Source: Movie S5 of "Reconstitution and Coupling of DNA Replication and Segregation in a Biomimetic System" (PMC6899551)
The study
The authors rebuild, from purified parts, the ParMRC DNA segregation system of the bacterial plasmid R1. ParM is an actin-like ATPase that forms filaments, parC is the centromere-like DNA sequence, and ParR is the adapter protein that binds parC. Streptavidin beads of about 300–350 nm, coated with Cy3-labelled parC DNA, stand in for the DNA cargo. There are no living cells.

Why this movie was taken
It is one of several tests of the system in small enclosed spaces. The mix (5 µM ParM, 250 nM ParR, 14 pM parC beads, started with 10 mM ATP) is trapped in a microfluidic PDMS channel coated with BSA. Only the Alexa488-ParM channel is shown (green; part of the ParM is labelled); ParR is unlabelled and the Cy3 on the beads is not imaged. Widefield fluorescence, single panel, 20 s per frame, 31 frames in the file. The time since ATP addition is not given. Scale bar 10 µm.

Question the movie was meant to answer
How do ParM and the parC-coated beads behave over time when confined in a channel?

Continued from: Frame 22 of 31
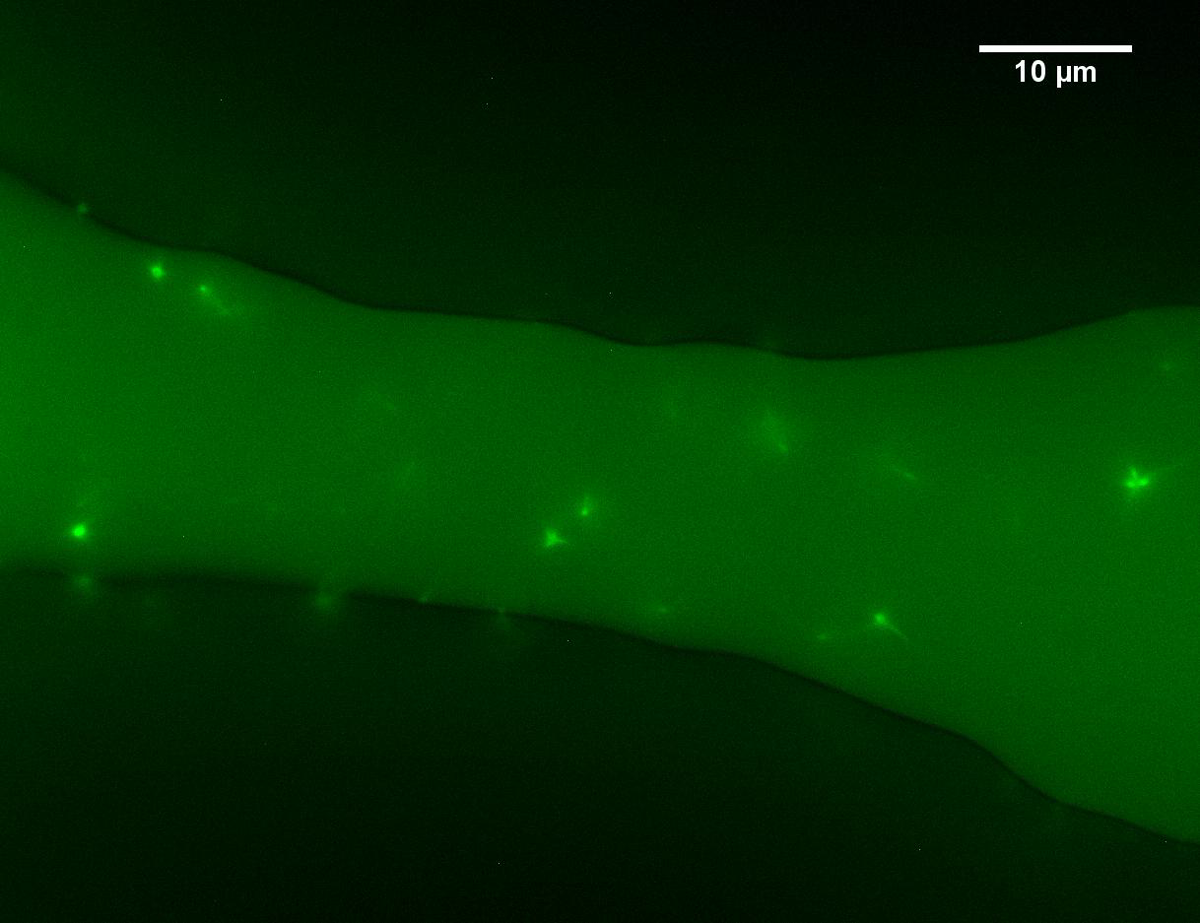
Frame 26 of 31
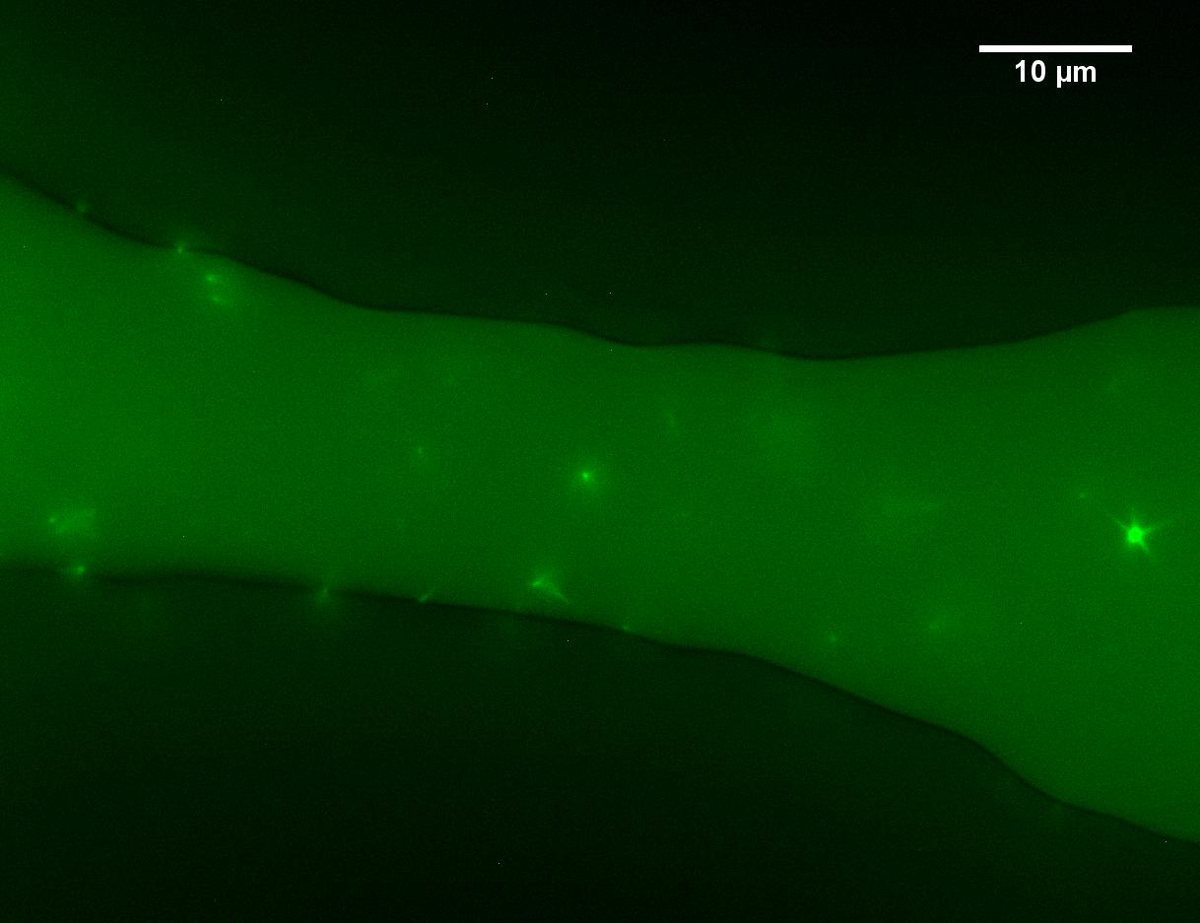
ParM arms may now be driving two cargo pairs apart, but no lasting spindle is visible. The mid-channel pair that had stayed together separates in every frame, from about 3 to 7.5 µm in 80 s. Its rate of roughly 3–4 µm per minute fits ParM elongation, and so steady a separation is hard to explain by diffusion. The lower partner's arms reach into the gap for two frames, yet no continuous bundle is resolved, so an unseen spindle or pushing arms both remain possible. That partner, still armed, nears the lower wall.

The tapered aster's arm first swings toward its small neighbour, almost bridging them. The pair then opens from about 4 to 7 µm while the neighbour barely moves. The arm soon points elsewhere and the aster blurs, so this may be brief pushing followed by lost contact.

The three-lobed aster resolves into one core with radial arms, weakening my several-bead reading. One arm reaches about 5–6 µm and is gone 20 s later, by collapse or tilting. Near the upper wall, a compact focus lines up end to end with an armed aster for about 40 s, then parts at the wall, suggesting a transient contact. On its other side that aster holds a small focus by a visible strand of 2–3 µm, and the two end closer together, so a ParM link need not push its cargoes apart.

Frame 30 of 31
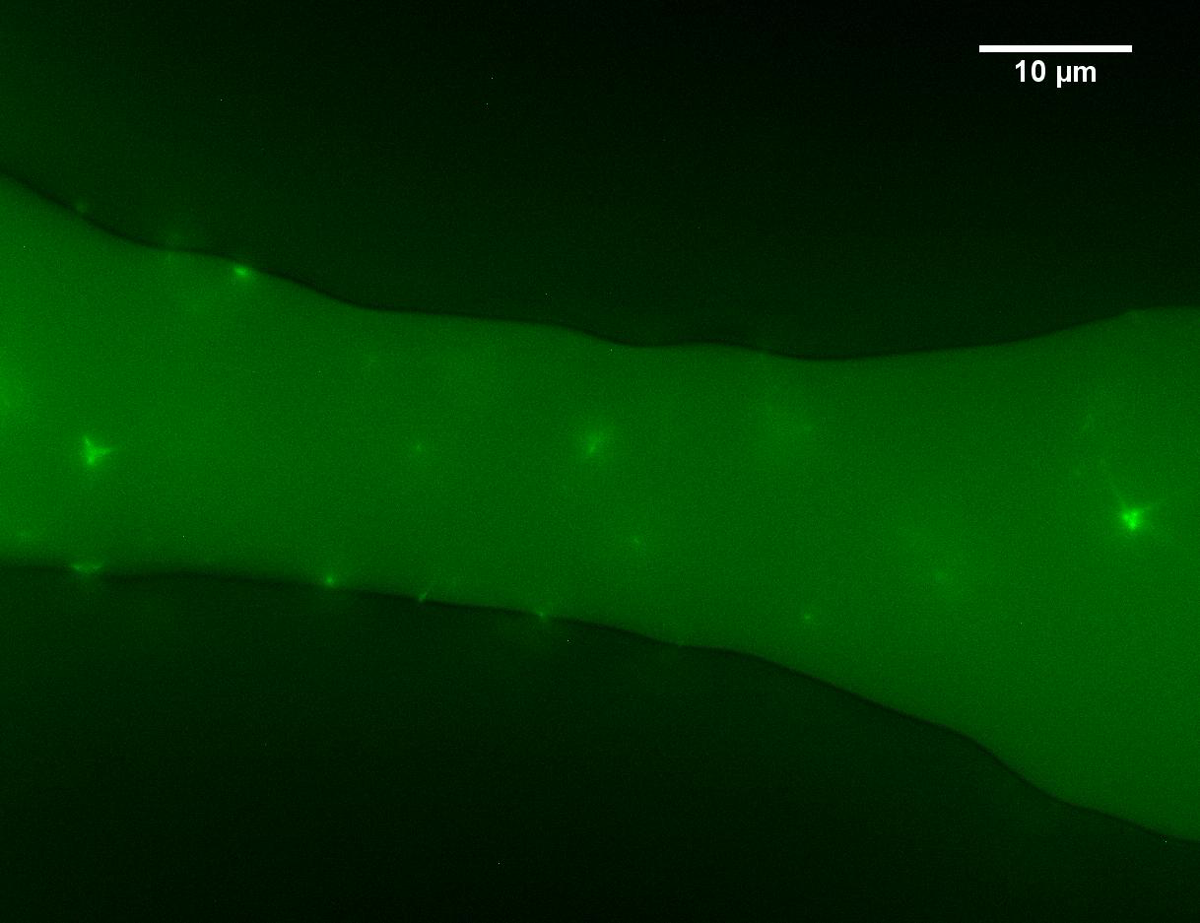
ParM asters keep moving apart, probably driven by their filaments, and the channel wall now seems to limit one separation. The mid-channel pair opens further, from about 7.5 to 11.4 µm in 80 s, but slows after the lower cargo, which has lost most of its visible arms, reaches the wall. That fits a cargo running out of space, although no bundle joins the two, and loss of filament contact could also slow it.

Near the left end, a blurred aster sharpens into a three-armed one and leaves a small neighbouring focus, from about 1 to 7 µm, widening in every frame at roughly 4 µm per minute. A faint strand may lie between them early on, so brief pairing followed by elongation is plausible but unproven.

The aster with radial arms loses its symmetric rays, then shows a straight strand of about 4 µm pointing toward a faint, blurred aster. This could be new growth, tilting or a search arm; capture is not shown. At the upper wall, one focus settles against the boundary as its close neighbour blurs away. Solution ParM still shows no clear depletion.

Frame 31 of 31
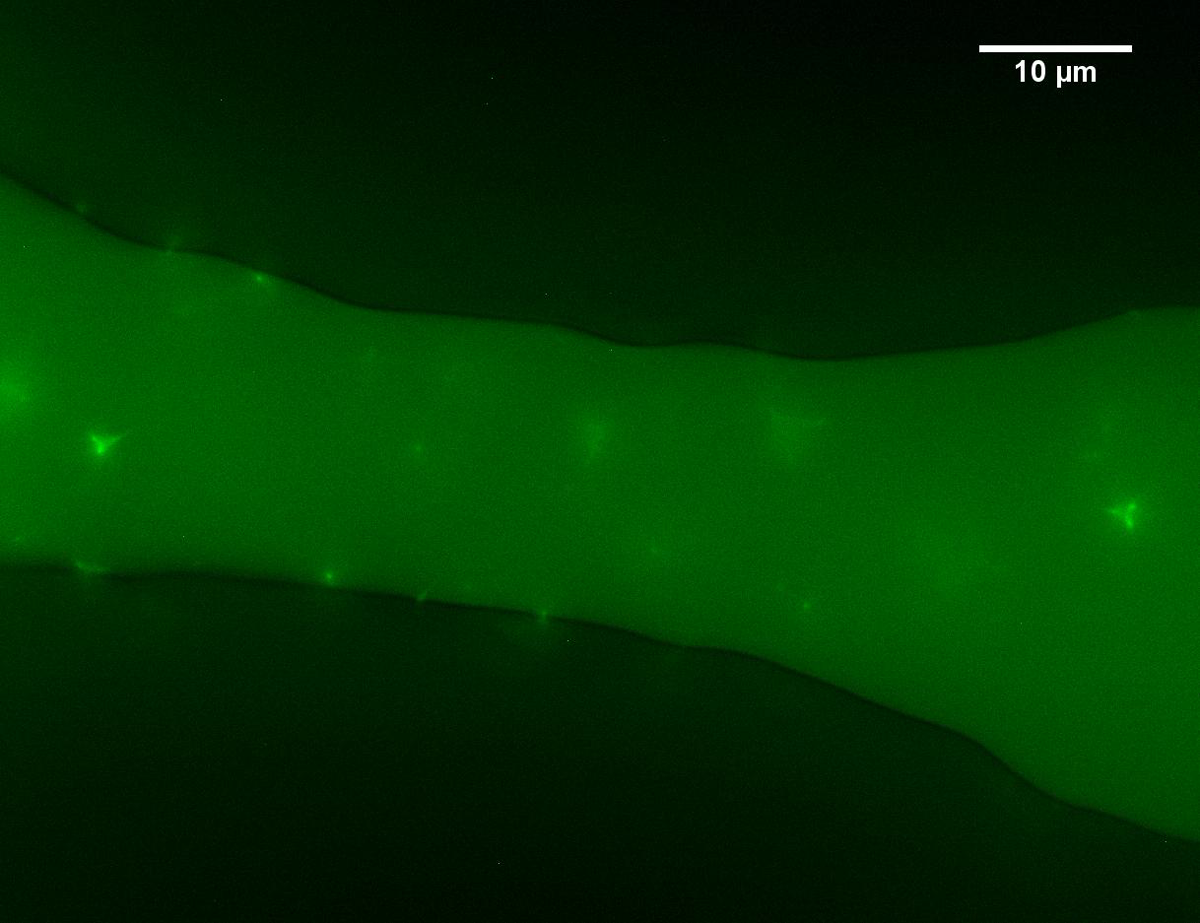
ParM is still remodelling on the beads as the movie ends, but its last candidate link has not captured a partner. The radial aster loses the 4 µm strand that pointed toward the faint aster and now shows three short arms. This fits collapse of an unpaired bundle, though rotation out of focus could do the same.

The left three-armed aster keeps its arms and shifts about 0.7 µm. Its gap to the small focus near the lower wall widens again, from about 7 to 8 µm, with no bundle between them. The earlier mid-channel pair is now about 12 µm apart: one cargo rests at the lower wall while the other blurs. At the upper wall, a focus slides just over 1 µm along the boundary, so walls seem to restrict cargo without necessarily immobilising it.

Over these 10 minutes, confined ParM sustains dynamic asters and moves several cargo pairs apart at a few µm per minute. One of them shows a bundle, though only in some frames. No network forms, and the soluble pool is not clearly depleted.

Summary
ATP-bound ParM polymerises on ParR–parC beads. In other work, free ends collapse after ATP hydrolysis, whereas antiparallel pairing between filaments from two cargoes stabilises them and lets growth push the cargoes apart [PMC3794156]. Asters are already present at 0 s (frame 1), with arms mostly 1–3 µm long and a few bent strands up to about 10 µm. Arms then appear and vanish between 20 s frames, consistent with dynamic instability, though tilting also hides them. Around 60–80 s, one arm bows against the upper wall as its aster moves inward. From about 100 s a mid-channel aster splits into two, and these cargoes separate from about 1 to 15 µm by 340 s, at roughly 3.4 µm per minute. A strand joins them at 200 s and again at 300–320 s. A separate 4 µm bridge at 220 s, to a third cargo, is gone 20 s later. From 420 to 580 s, another pair separates from 3 to 11.4 µm without a resolved bundle, slowing once one cargo reaches the lower wall; a third, near the left end, opens from 1 to 8 µm in the last 100 s. At 600 s, armed asters remain, but fewer are in sharp focus, and the soluble ParM glow persists.

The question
The movie answers this partly. Clearly, confined ParM forms discrete asters that remodel for at least 10 minutes; they do not fuse into a network (frames 1, 9, 15, 26, 31). Walls limit cargo movement, but some cargoes slide along them (frames 15, 31). Segregation is probable for one pair, which moves apart steadily through frames 7–18 and is joined by a visible strand in frames 11, 16 and 17; its identity rests on following it through blurred frames. Two other pairs separate at similar, steady rates (frames 22–29 and 26–31) without a continuous bundle. Diffusion is a poor explanation for all three: foci keep their direction between frames, and mean squared displacement grows faster than diffusion predicts. Slow drift or filaments out of focus are not excluded. The paper's unconfined movies give a comparison: in Movie S1 two poles part from about 3 to 28 µm at 5 µm per minute with a bundle visible between them, and in Movie S2 long bundles link many cargoes. In the channel, links are fewer and shorter-lived to view. Bead behaviour is inferred, because Cy3 is not imaged. Focus changes, 20 s sampling, and possible differences in cargo density and imaging between movies prevent assigning these outcomes to confinement.

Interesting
1. A small focus leaves one partner (frames 3–11), swings past a second, leaves that one at about 4 µm per minute (frames 8–12), and is briefly bridged to a third (frame 12). This resembles the shuttling of beads between partners that the paper calls pendeling in an unconfined movie. The path is clear, the cause moderately likely. Two-colour imaging of beads and filaments at 1–2 s intervals would test whether each turn follows a new filament contact.

2. Sharp, armed asters become fewer in mid-channel, while small foci persist at both walls (frame 1 versus 31). Cargo may be pushed to or captured by walls, settle out of focus, or lose filaments as ATP falls. Bleaching is a weak explanation, because the soluble glow does not dim. The trend is moderately sure, its cause open. Z-stacks with Cy3, ATP regeneration and uncoupled beads would separate these.

3. An arm bows at the wall as its aster retreats (frames 4–5), suggesting that growth can push a single cargo off a boundary without a partner. Confidence is low to moderate, with one case. Faster imaging, a nonhydrolysable ATP analogue and wells of different widths would test it.

